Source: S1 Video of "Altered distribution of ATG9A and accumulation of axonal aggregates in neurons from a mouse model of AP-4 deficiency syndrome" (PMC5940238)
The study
The authors characterise mice lacking the ε subunit of AP-4, an adaptor complex that sorts proteins at the trans-Golgi network and whose loss in humans causes a hereditary spastic paraplegia. They examine behaviour, brain structure, protein sorting and autophagy in neurons.

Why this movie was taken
It is part of the tests of axonal autophagy. Cultured hippocampal neurons from wild-type (WT, left) and AP-4 ε knockout (KO, right) mouse embryos were transfected with LC3B-GFP (green) at day 4 in vitro and imaged live at day 8 by spinning-disk confocal. LC3B has a cytosolic form and a lipidated form on autophagosome membranes. Top: straightened 50 µm segments of axon terminals; rightward movement is anterograde, leftward retrograde. Bottom: the matching kymographs in inverted grayscale, with distance across (50 µm) and time running down (5 min); these look the same in the first and last frames. Recorded at one image per second for 5 min; no running clock is printed.

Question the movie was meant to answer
Do LC3B-GFP structures move in the distal axon, in which direction, and does this differ between WT and KO neurons?

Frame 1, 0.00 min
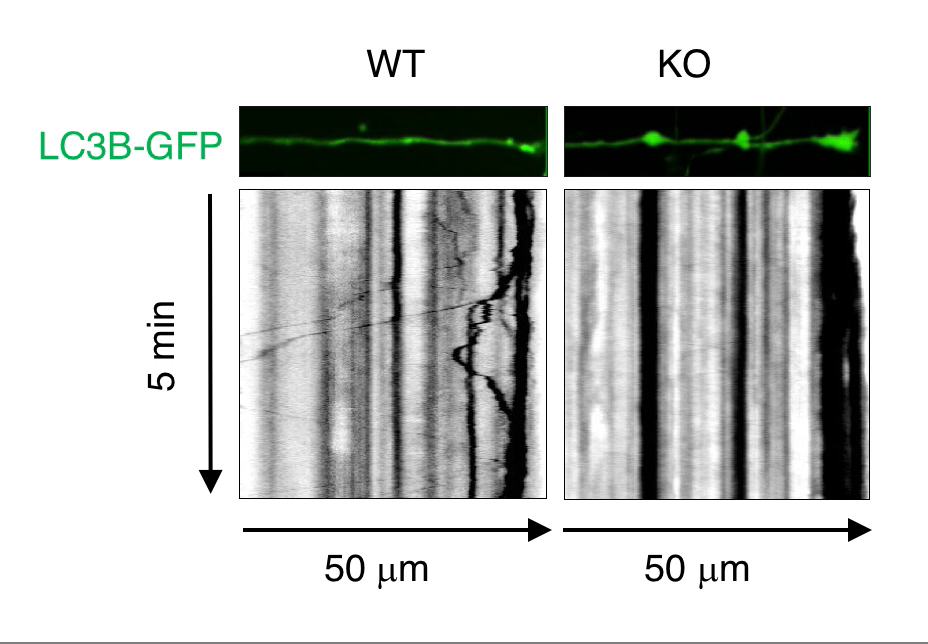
These are the distal axons of two hippocampal neurons, where autophagosomes typically form. In other neuronal studies, ATG9A vesicles help build the new membrane, LC3B is lipidated onto it, and the closed autophagosome first moves back and forth near the tip, then travels on dynein toward the soma, maturing by fusing with late endosomes and lysosomes. AP-4 helps export ATG9A from the trans-Golgi network, so its loss could starve the axon tip of a component needed to make autophagosomes. The experiment asks whether LC3B-GFP structures still form and move there.

At the start, the wild-type axon is thin and fairly even, with small LC3B-GFP concentrations along it and brighter ones near its distal end, possibly autophagosomes. The knockout axon carries two intense swellings and ends in a broad, spiky terminal resembling a growth cone. Because cytosolic LC3B also fills any thick region, that brightness alone does not show that autophagosomes have accumulated.

One image cannot show transport, but the kymographs already summarise the full five minutes: wild-type LC3B structures wander near the tip, two clear thin tracks run retrogradely across much of the segment and a fainter one runs anterogradely, while knockout signal stays mostly in place, apart from slight advance of the terminal's outer edge.

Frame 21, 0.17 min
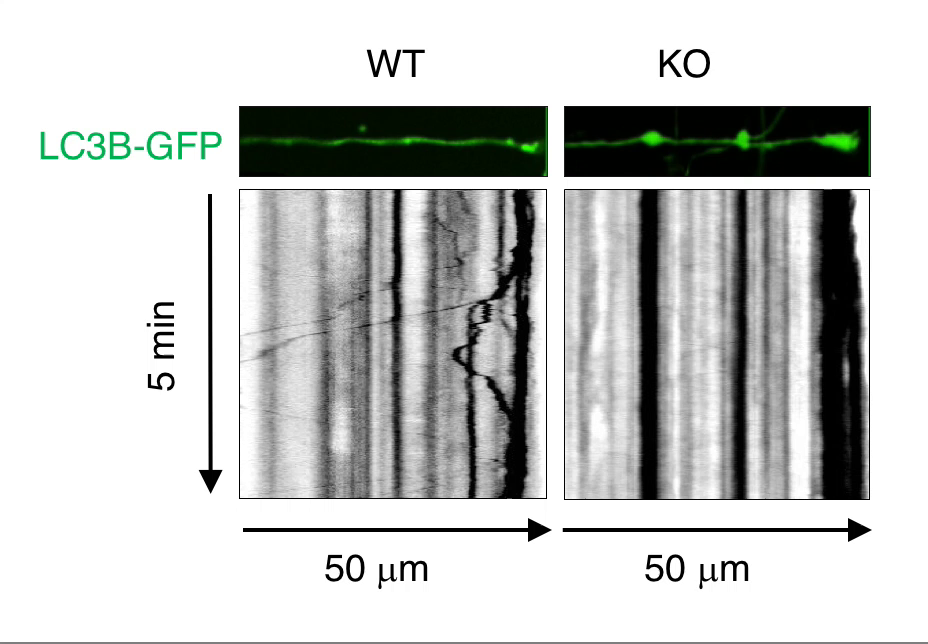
The knockout axon tip is remodelling its edge rather than visibly transporting LC3B structures. Within ten seconds its pointed upper projection shortens and the terminal becomes more compact and blunt. In growth cones, actin turnover extends and withdraws such protrusions within seconds, and that is the likely cause here, with cytosolic LC3B-GFP simply filling the changing shape. The tip is therefore still motile, which argues against a dead or fixed-looking axon as the reason for its still kymograph.

Both knockout swellings stay in place, and no LC3B punctum leaves them. In the wild-type axon, the bright material at the distal end changes outline slightly but stays near the tip, which could be short back-and-forth movement or reshaping of the terminal. Processive dynein-driven autophagosomes in other neurons would cover several micrometres in this time, so neither axon shows such a run yet. This interval is too short to separate the genotypes.

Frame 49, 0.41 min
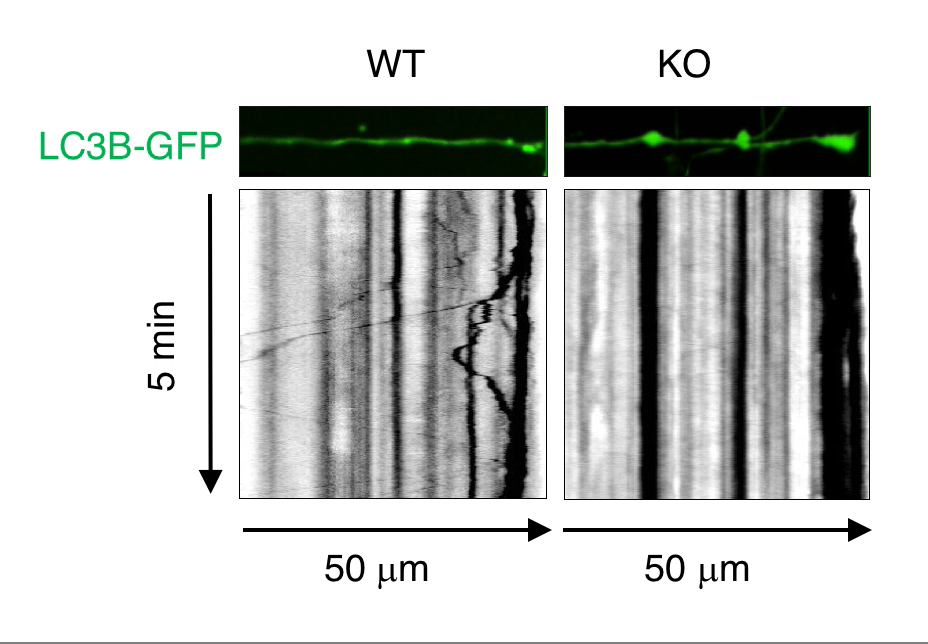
The wild-type axon has started to carry a faint LC3B structure along its shaft. From about 0.2 min a dim punctum leaves the edge of the stationary concentration roughly 20 µm behind the tip and moves anterogradely by 4 to 5 µm in about 12 seconds, close to 0.4 µm/s. That is slow for a freely running kinesin cargo, so an autophagosome pulled by opposing motors is a fair guess; a shifting patch of cytosolic LC3B is less likely because it keeps moving in one direction. At the tip, a small bead pokes beyond the bright distal LC3B body without leaving the terminal. No retrograde run has begun.

The knockout tip keeps remodelling without sending any visible LC3B structure back along the axon. Over about 14 seconds its ragged front gathers into a wedge: several short spikes merge or withdraw, one thin projection remains at a corner, and the opposite side bulges outward. The front edge pulls back by about half a micrometre, so this is a change of shape rather than growth. In other growth cones, actin assembly pushes the edge out while rearward actin flow and myosin II pull it in; a shifting balance between them probably moves the cytoplasm, and cytosolic LC3B-GFP with it. The two swellings hold their position and size, so they are not shuttling as single cargoes, although small autophagosomes inside them could move unseen.

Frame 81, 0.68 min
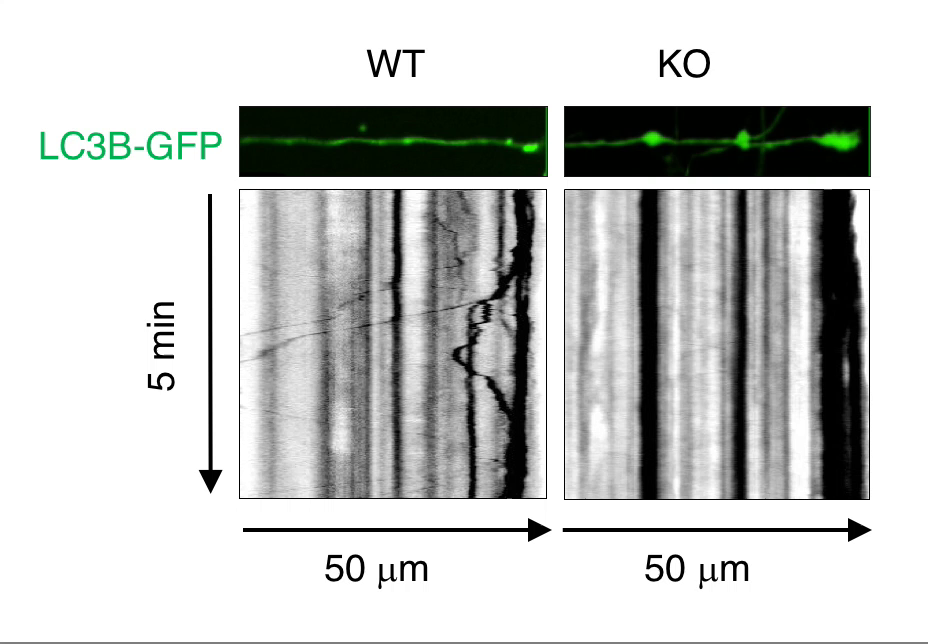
The wild-type axon keeps moving its faint shaft LC3B structure toward the tip, now in short steps. It lingers for several seconds about 14 µm behind the tip, then advances another 2 to 3 µm and stops near 0.65 min. Step, pause and step fits an autophagosome under opposing motors, although its weak contrast leaves its identity open. At the tip, the protruding bead falls back into the brightest LC3B material, which draws into a more compact body with a smaller punctum staying just behind it. This could be autophagosomes jostling or clustering, or simply the terminal reshaping. No retrograde run has begun.

The knockout terminal has switched from gathering its edge inward to pushing it out again. Over about 16 seconds the wedge with its single corner projection becomes a rounder body with short spikes along its upper side, while the bulge on the opposite side draws in and the front moves forward by less than a micrometre. Renewed actin assembly into small filopodia probably drives this, with cytosolic LC3B-GFP following the new shape. The tip therefore has working local motility, even though no LC3B punctum can be seen leaving it or either of the fixed swellings. Loss of AP-4 ε has not stopped the edge machinery in this axon.

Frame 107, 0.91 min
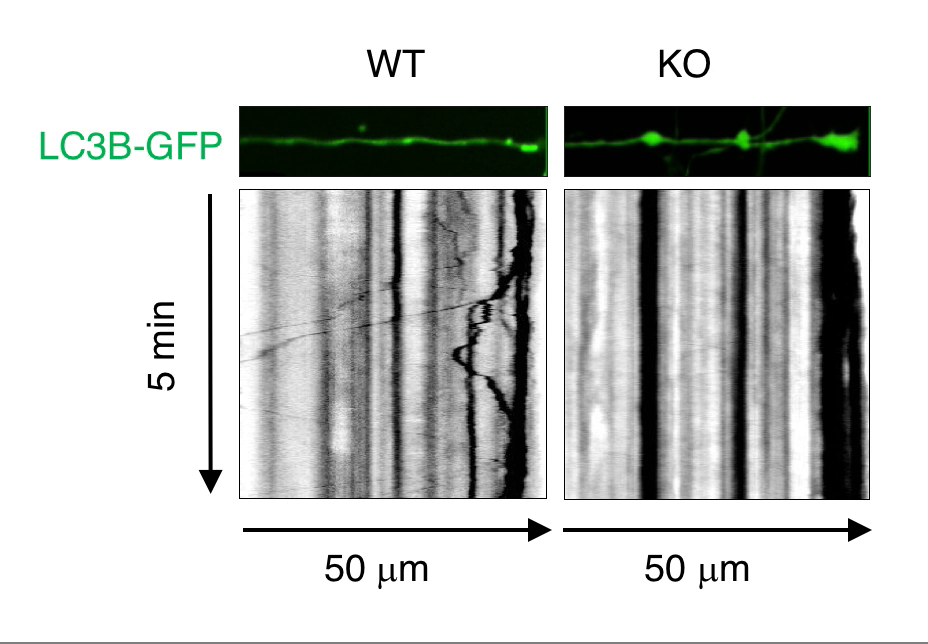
The knockout terminal has lost its brief forward push: over about 14 seconds its rounded front flattens and retreats slightly. The spikes along its upper side resolve into one corner projection and a small peak further back, giving the tip a flared, fan-like outline. Such reversals within seconds fit protrusion and retraction alternating at a growth cone, probably as local actin assembly competes with rearward flow, so the earlier advance was a fluctuation rather than the start of growth. Both swellings stay put, and no separate LC3B punctum emerges from them or the terminal.

In the wild-type axon, the bright distal LC3B body lies flatter and more elongated along the axon, while the smaller punctum behind it holds position. A tubular or clustered autophagic structure turning in place could do this, as could the terminal narrowing around cytosolic LC3B. It has not left the tip; the kymograph places its clear inward movement a little later.

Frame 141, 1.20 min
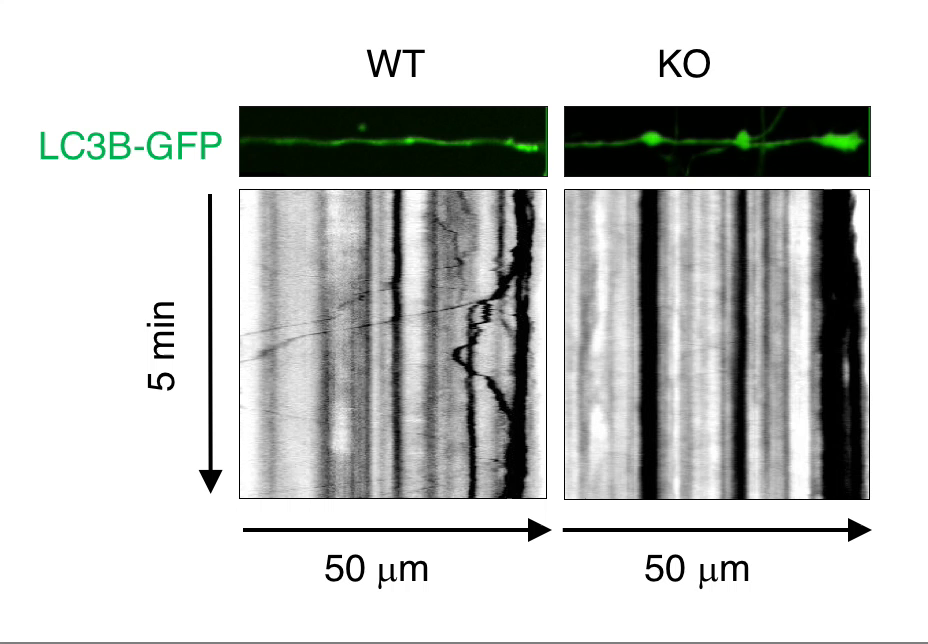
The wild-type axon is gathering LC3B structures at two places. On the shaft, near 1.0 min, a faint concentration drifts 2 to 3 µm retrogradely to where the earlier anterograde structure had stopped, and by about 1.08 min a distinct, brighter punctum sits there, roughly 10 µm behind the tip. Two small autophagosomes meeting would explain this; one organelle coming into better focus could look similar. It stays there until the end of the interval. At the tip, the compact distal body spreads into a longer, uneven structure reaching back toward the smaller punctum, and the kymograph's inward drift begins at about this time. This could be one autophagosome separating from a cluster, probably pulled by dynein, or a tubular structure stretching between opposing motors. Reshaping of the terminal remains possible.

The knockout tip holds its flared front at first, then pushes out a central point by roughly a micrometre as the front becomes tapered. Local actin assembly probably drives this renewed protrusion, with cytosolic LC3B-GFP filling it, so the advance need not be anterograde autophagosome transport. Both swellings stay put and release no visible punctum, leaving edge motility as the only clear movement in this axon.

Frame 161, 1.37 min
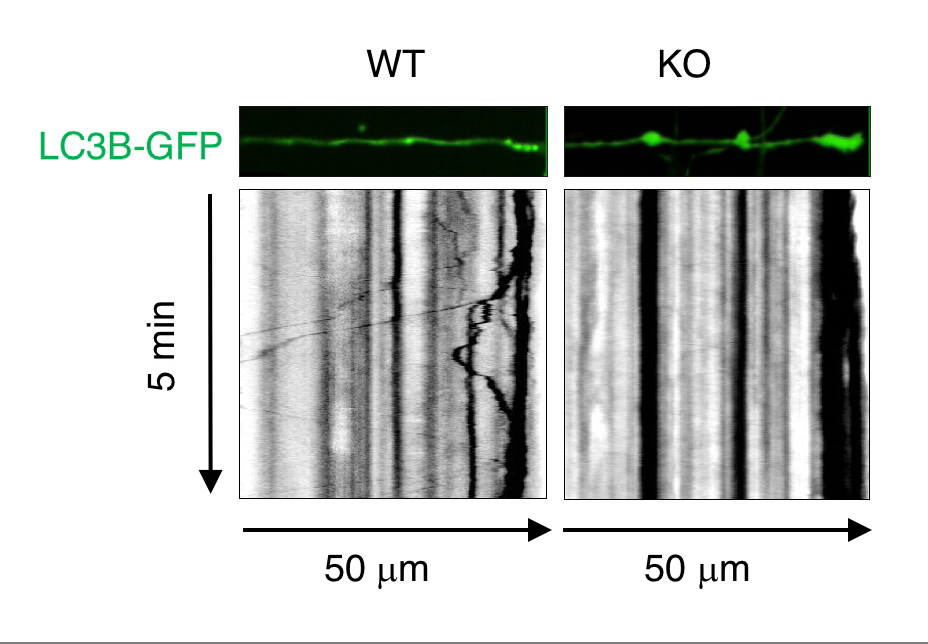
The wild-type axon sends its shaft LC3B punctum on a retrograde run, the first clear one in the recording. From about 1.21 min the punctum that had waited some 10 µm behind the tip moves steadily toward the soma, covering about 8 µm in 9 seconds, close to 0.9 µm/s. It reaches the edge of the stationary concentration farther back as the interval ends. That speed and direction suit dynein, which moves axonal autophagosomes at about 0.8 µm/s in other hippocampal cultures (PMC12005456). This cargo had first moved anterogradely, so it probably switched from opposed motors to dominant dynein.

At the tip, the uneven distal body resolves into a short row of beads, with the innermost close to the punctum behind it. Discrete beads fit a cluster of autophagosomes spreading along microtubules, though a tubule pinching, or cytosolic LC3B in a varicose terminal, could look similar. No bead has left on a long run.

The knockout terminal withdraws its central point and extends its upper front corner instead, so the body becomes curved with little net advance. Protrusion has probably shifted to another patch of actin-rich edge. No separate puncta resolve within this bright terminal, though dense cytosolic LC3B could hide them, and both swellings remain fixed.

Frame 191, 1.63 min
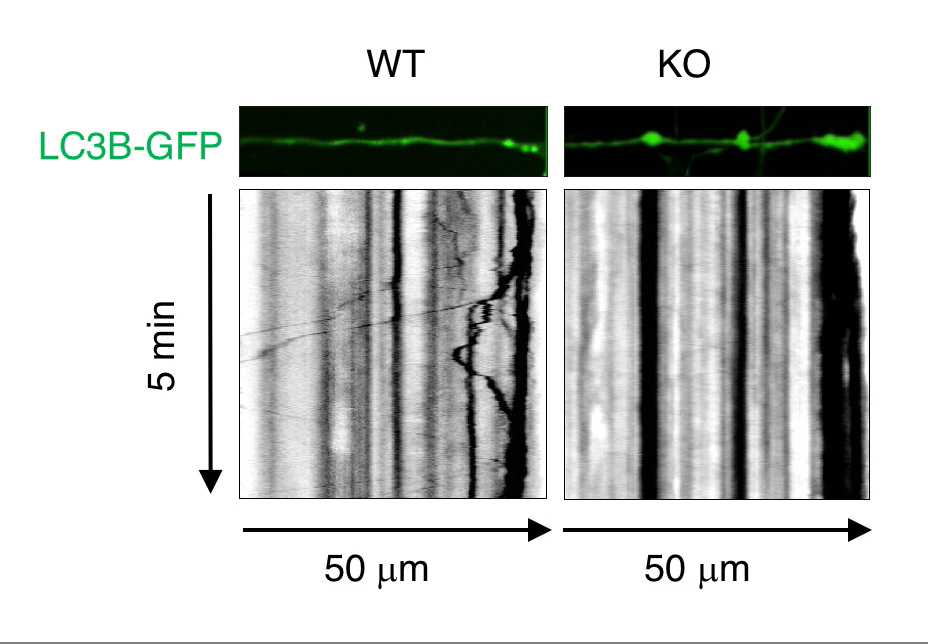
The wild-type axon now handles LC3B structures at two sites. At the tip, it separates them into two groups: over about 16 seconds the row of beads opens, the innermost bead seems to join the punctum behind it, which becomes the brightest spot, and two beads stay near the end with a dimmer gap between. Short dynein-driven travel followed by clustering or fusion of autophagosomes would explain this, though overlap alone could brighten the spot. The kymograph track bends inward at this time, but the shift is only a micrometre or two.

Farther back, the punctum that had run retrogradely reaches the stationary concentration and halts there for roughly ten seconds. The joint spot shifts 1 to 2 µm toward the soma, and near 1.6 min a faint punctum moves on from it. A pause at a varicosity, perhaps through a tether, microtubule ends or contact with an endolysosome, would explain the stop. Continuation of the same cargo is likely but cannot be proved where the two overlap.

The knockout terminal fills its thin corner projection into a rounded lobe, advancing its front by less than a micrometre. Cytoplasm probably flowed in behind actin-driven protrusion, carrying LC3B-GFP. The swellings remain fixed and no punctum separates, so the axons now differ in visible LC3B movement.

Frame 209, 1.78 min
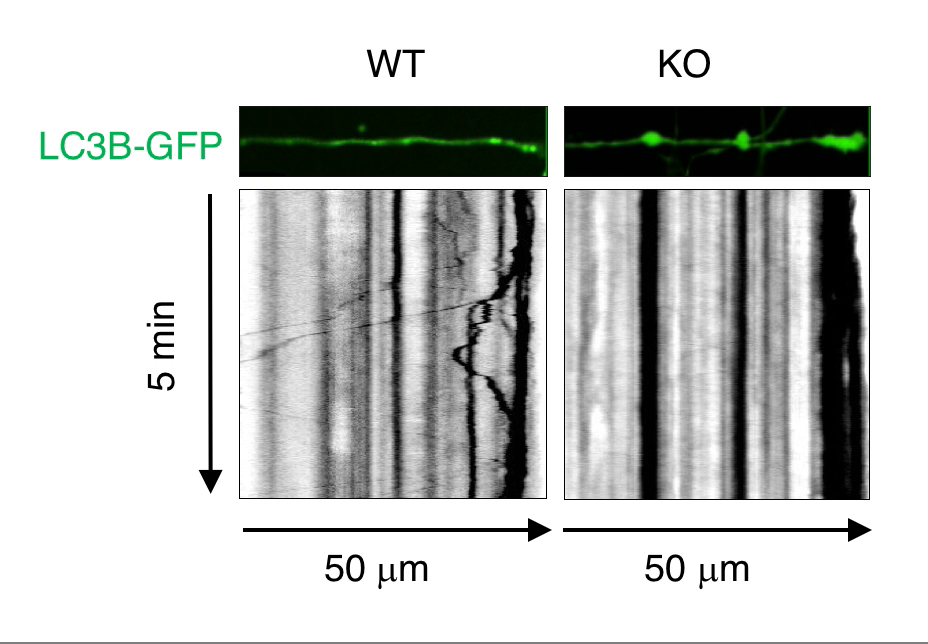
The wild-type axon is now carrying its inner LC3B group retrogradely, separating it further from the tip. The two terminal beads hold their places while the bright punctum first loosens into a longer, dimmer structure, then shifts inward. It covers about 2 µm in 9 seconds, most of it in the last few seconds. That burst is within the range known for dynein-driven cargo, so an autophagosome or small cluster is probably being pulled along microtubules. A dim punctum stays at the old position, so the earlier brightening was at least partly overlap rather than completed fusion, and only part of the group was released.

Farther along the shaft, the faint punctum that left the stationary concentration moves another 2 to 3 µm toward the soma and then slows. Two cargoes are therefore moving retrogradely at once, each with its own pauses.

The knockout terminal only reshapes: its inner upper bulge flattens, the front lobe narrows, and a small point persists underneath. Its swellings stay fixed and no punctum departs, so the contrast in LC3B movement between these two axons strengthens.

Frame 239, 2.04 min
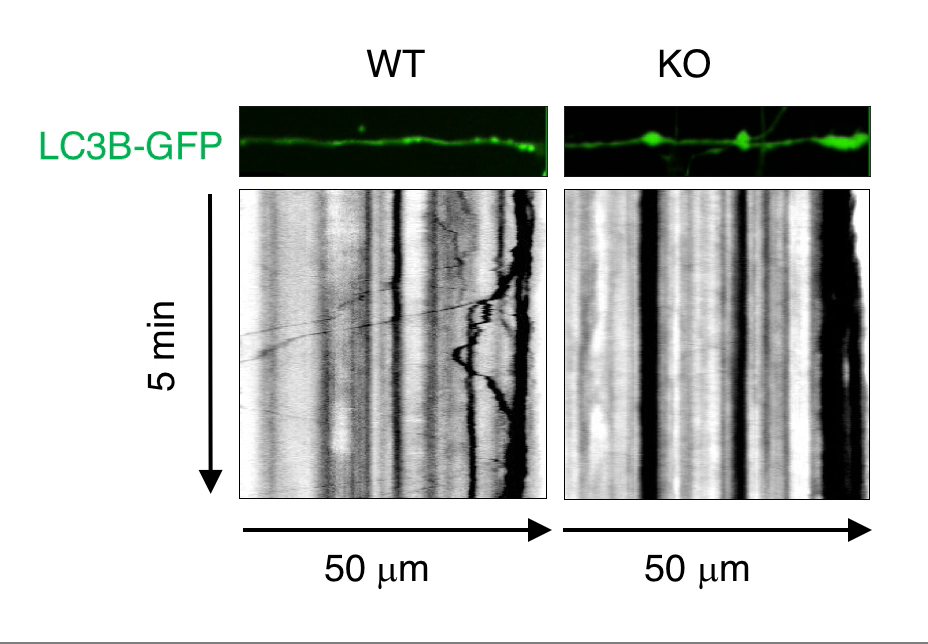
The wild-type axon releases one LC3B structure from its inner group on a long retrograde run. The group first tightens into one compact spot, and from about 1.83 min a small punctum leaves its inner side and travels about 12 µm toward the soma by the end of the interval, close to 1 µm/s. This smooth run at dynein-like speed suits an autophagosome that has gained processive transport, and it forms the long diagonal line in the kymograph. A second faint punctum, farther toward the soma, creeps on by 2 to 3 µm.

What remains of the group resolves into two structures that end up 2 to 3 µm apart, the inner one having shifted slightly toward the soma while the outer jitters close to the starting point. This fits clustered autophagosomes separating under different balances of dynein and kinesin, though fission of one structure remains possible. A dim punctum still waits between them and the tip. The terminal beads briefly overlap, then reappear separately, so they did not fuse.

The knockout terminal absorbs its lower point and pushes its front lobe forward by less than a micrometre, reaching the limit of the recorded segment. The swellings stay fixed and no punctum leaves them or the terminal.

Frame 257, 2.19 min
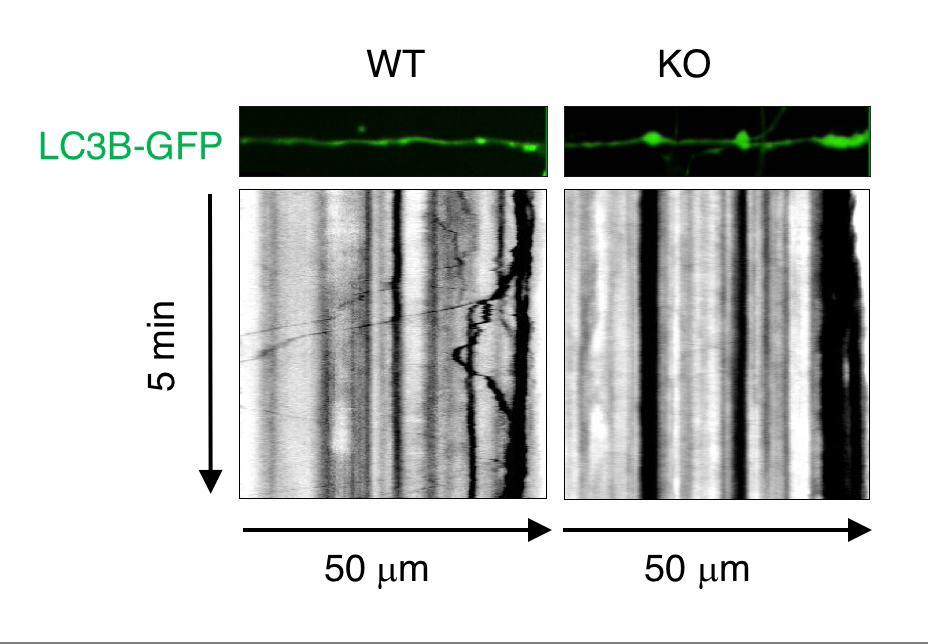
The wild-type axon reunites its two inner LC3B structures while exporting two others. For about six seconds the pair stays 2 to 3 µm apart; then, within about three seconds, the outer one appears to run retrogradely to the inner, leaving one brighter spot. That step, roughly 0.7 µm/s, suits dynein briefly winning on an autophagosome that had been held or balanced by kinesin. In the kymograph the outer one jitters by about a micrometre until this step joins the tracks. Meeting again after parting makes two cargoes a better reading than fission, and the brighter spot may be contact rather than fusion.

The released punctum reaches the stationary concentration on the shaft, pauses there for some five seconds and moves on past it, as the earlier cargo did. That earlier cargo has resumed its own run toward the soma at about 0.8 to 0.9 µm/s. A shared pause site suggests a local tether or obstacle there. The dim punctum left near the terminal beads begins to edge back toward the tip.

The knockout terminal thins its front lobe and draws in its lower edge while the upper corner reaches the segment limit, probably more actin-driven reshaping. Its swellings remain fixed and release no visible punctum, although dense LC3B-GFP could hide movement inside them.

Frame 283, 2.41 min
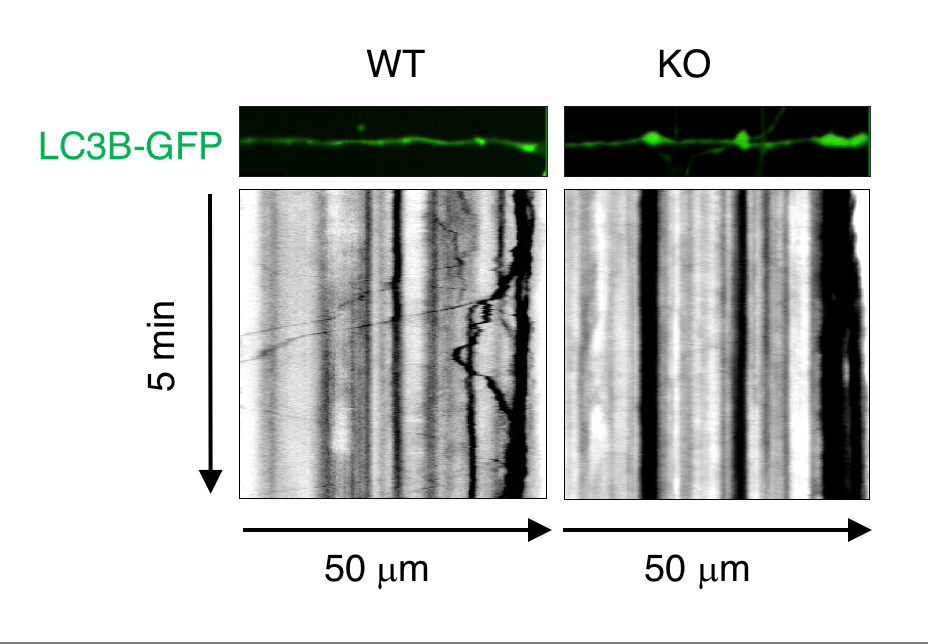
The wild-type axon exports two LC3B structures retrogradely while a third pair stays behind. The first runner reaches the inner end of the recorded segment at about 2.38 min. The second, which had paused at the stationary concentration, covers roughly 11 µm in 13 seconds, about 0.85 µm/s, and follows the same path. Both fit dynein carrying autophagosomes toward the soma, each with pauses.

The inner pair stays in place. Its brighter member edges about 1 µm toward the tip around 2.28 to 2.31 min, which resolves the dimmer one beside it, then returns, so the spot is compact again at the end. Two autophagosomes near each other without lasting fusion, probably under nearly balanced motors or a local tether, would do this. The dim punctum between the pair and the tip travels anterogradely and rejoins the terminal body by about 2.3 min, leaving a single tapered mass; clustering or fusion could follow.

The knockout terminal withdraws the upper corner that had reached the segment limit and rounds its front, while a blunt peak rises at its inner end, leaving a saddle between. Local retraction and contraction probably redistribute cytoplasm and LC3B-GFP within the tip. Both swellings remain fixed, and no punctum leaves them or the terminal.

